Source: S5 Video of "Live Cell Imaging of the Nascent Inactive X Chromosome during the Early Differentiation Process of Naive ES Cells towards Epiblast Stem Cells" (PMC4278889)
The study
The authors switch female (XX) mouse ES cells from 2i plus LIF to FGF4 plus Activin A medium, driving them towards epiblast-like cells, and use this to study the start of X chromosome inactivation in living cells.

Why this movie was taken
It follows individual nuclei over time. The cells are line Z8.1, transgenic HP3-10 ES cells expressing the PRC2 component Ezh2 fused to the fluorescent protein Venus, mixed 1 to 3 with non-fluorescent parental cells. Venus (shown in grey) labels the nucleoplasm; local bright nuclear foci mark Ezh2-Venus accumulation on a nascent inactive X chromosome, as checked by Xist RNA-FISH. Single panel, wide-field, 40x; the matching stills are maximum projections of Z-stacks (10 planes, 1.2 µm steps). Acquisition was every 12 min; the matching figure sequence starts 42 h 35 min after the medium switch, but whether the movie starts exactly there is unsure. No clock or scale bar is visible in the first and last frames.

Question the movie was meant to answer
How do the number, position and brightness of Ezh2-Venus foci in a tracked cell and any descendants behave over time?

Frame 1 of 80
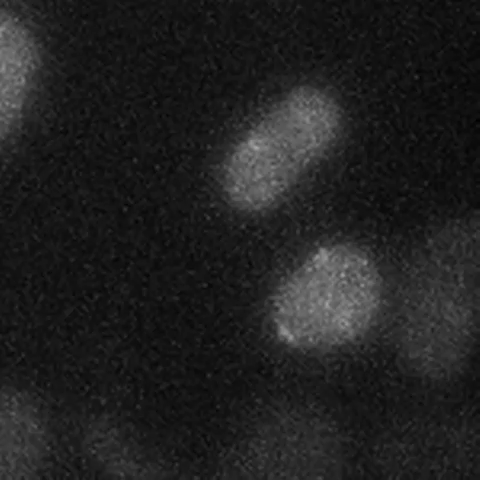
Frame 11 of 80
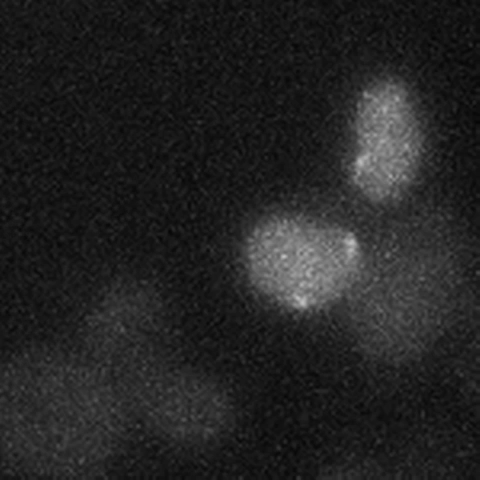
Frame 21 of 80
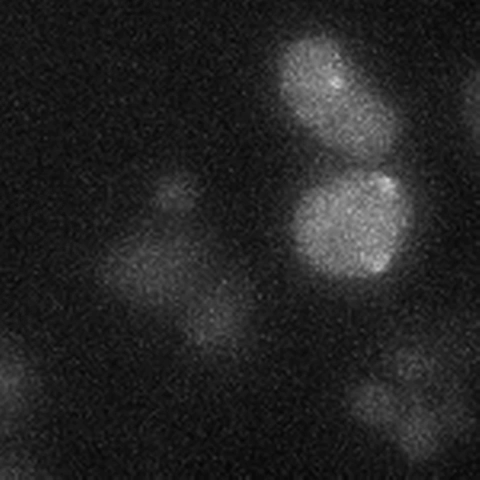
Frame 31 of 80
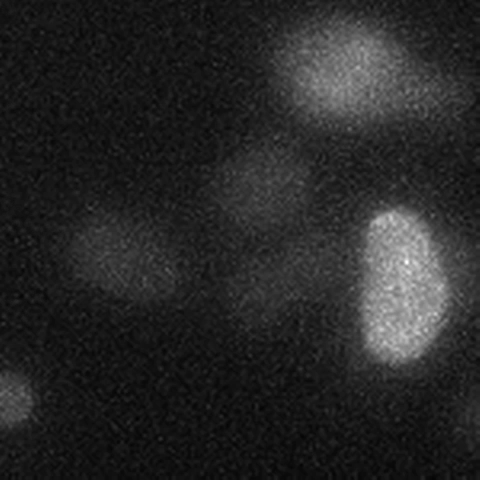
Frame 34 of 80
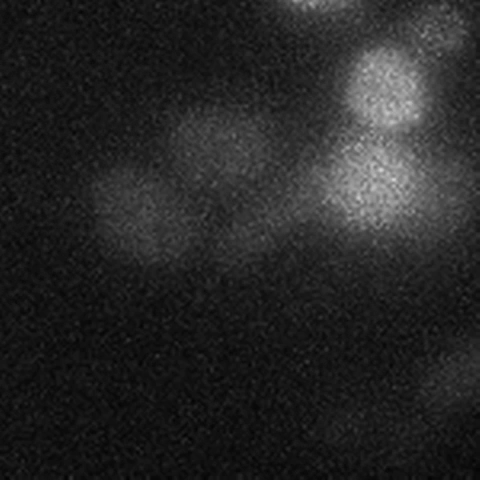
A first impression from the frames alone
Two PRC2 foci in the mother, but at most one stable focus in each presumed daughter. Seen: two Ezh2-Venus foci persist at the nuclear edge for over 5 h. After the apparent division, each daughter shows at most one recurring focus (clear in both around frames 69-72). Established: transient biallelic Xist that resolves to one allele is known in differentiating female mouse ES cells. Inference: the cell may have corrected biallelic PRC2 recruitment across one division, with mitosis clearing both X chromosomes and only one regaining PRC2. It is unknown whether both sisters kept the same X. If they kept different ones, the choice was made after division; if the same, the mother had probably already marked one X.

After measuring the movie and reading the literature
Two-spot mother cell gives one-spot daughters
A mouse stem cell with a silencing protein gathered at two spots, taken to be its two X chromosomes, divided into two cells that each showed only one clear spot for several hours, which is exactly what the authors made this movie to show.

What cannot be tested comes first. This movie has one colour, one division and no allele tag, RNA-FISH or karyotype of the cells filmed. It cannot show which X each daughter kept, whether Xist or gene silencing changed, or whether the state lasts, because the daughters are not followed to their next mitosis.

What is seen is clear, for n = 1 division. The mother has exactly two foci in 16 of 16 isolated frames, still present at frame 28. The nucleus rounds and blurs at frames 32-36 and two equal nuclei are present at frame 37. They have no focus in 10 of 10 views at frames 37-41. One recurring focus appears in one daughter by about frames 53-54 and in the other by about frame 57. From frame 57, 27 of 30 isolated views show one focus, 3 show none and none shows two. Artificial second foci added to these nuclei were recovered in 83% of placements at contrast 0.5 and 98% at 0.6, but in 42% at 0.4 and 12% at 0.3. A second focus like the mother's (0.49-0.60) is therefore excluded; a faint one is not.

Other movies speak against a rule. In S3 Video both daughters regain two foci (50 of 53 views). In S6 Video one daughter regains two and its sister holds one for almost 3 h before gaining the second. In S4 Video one focus fades before mitosis. None of the four repeats the full S5 pattern, so correction by division is not general, and delayed recruitment remains the strongest rival. Loss of Ezh2-Venus without loss of Xist is also open: about a fifth of Xist clouds lack a focus. A tetraploid mother is unlikely, since nearly all two-cloud parental cells at 48 h have two Xic signals.

The source paper already reports this. S5 Video is Fig. 4B, whose legend states that the daughters had one territory for over 6 h although the mother had two. The text calls this class more frequent than interphase fading, says its stability is unclear, and discusses reversion, Ezh2 plasticity, a tag effect and non-equivalent X chromosomes. The nearest later work I opened, PMC8206119, reports transient biallelic Xist and silencing before the monoallelic state.

The observation is real and is the movie's published headline. What this check adds is a count and a detection limit, not a new finding.

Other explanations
1. Delayed or weak recruitment on the second X (about 50%). For: a daughter in S6 Video and S2 Fig has one focus for almost 3 h, then two; the authors saw such extreme asynchrony three times and cannot exclude temporary states; a 0.3-contrast focus is recovered only 12% of the time. Against: none appears at mother-like contrast by frame 80, 8.6 h after frame 37, longer than the 3 h delay.
2. Ezh2-Venus lost from one X while Xist and silencing remain, or a tag effect (about 20%). For: all foci match an Xist cloud but about one fifth of clouds lack a focus, and foci lag Xist (Fig. 2E, F); the authors name plasticity and tag effects. Cannot be tested in this movie.
3. Two foci overlapping in projection (about 3%). Against: single through many orientations; foci about 16-20 px apart are resolved in S3. Pairs nearer than 14 px would be merged.
4. Missed by blur, bleaching or wrong sister assignment (under 3% for mother-like foci). Against: recovery 83-98% at 0.5-0.6 and authors' Z check.
5. Tetraploid mother: not tested in this cell. Against: nearly all two-cloud parental HP3-10 cells at 48 h have two Xic signals (Fig. 1E).

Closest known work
Nearest: PMC4278889 (source, opened): the same cell, same claim and same caveat. Nothing is left as new except an independent count and a detection limit.
PMC8206119 (passages opened): allele-specific single-cell RNA-seq in differentiating mouse ES cells; transient biallelic Xist with biallelic silencing right before the monoallelic state. Same process in populations; no live lineage or PRC2.
PMC6403393 (passages opened): biallelic Xist in about 15% of epiblast cells at E5.25-5.5; fixed embryos, no lineage.
PMC6541438 (search abstract only): Eed maternal-null embryos stochastically silence Xist from one of two X chromosomes.

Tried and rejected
Repeated frames: none found at a mean difference under 2 grey levels. Apparent second foci in late daughters: debris touching the nucleus (frames 70, 74, 76) or one focus split into two peaks (frames 73, 78). Method blindness: rejected for mother-like foci, since S3 daughters score two in 50 of 53 views and added foci of 0.5-0.6 are recovered 83-98% of the time; not rejected for faint foci.

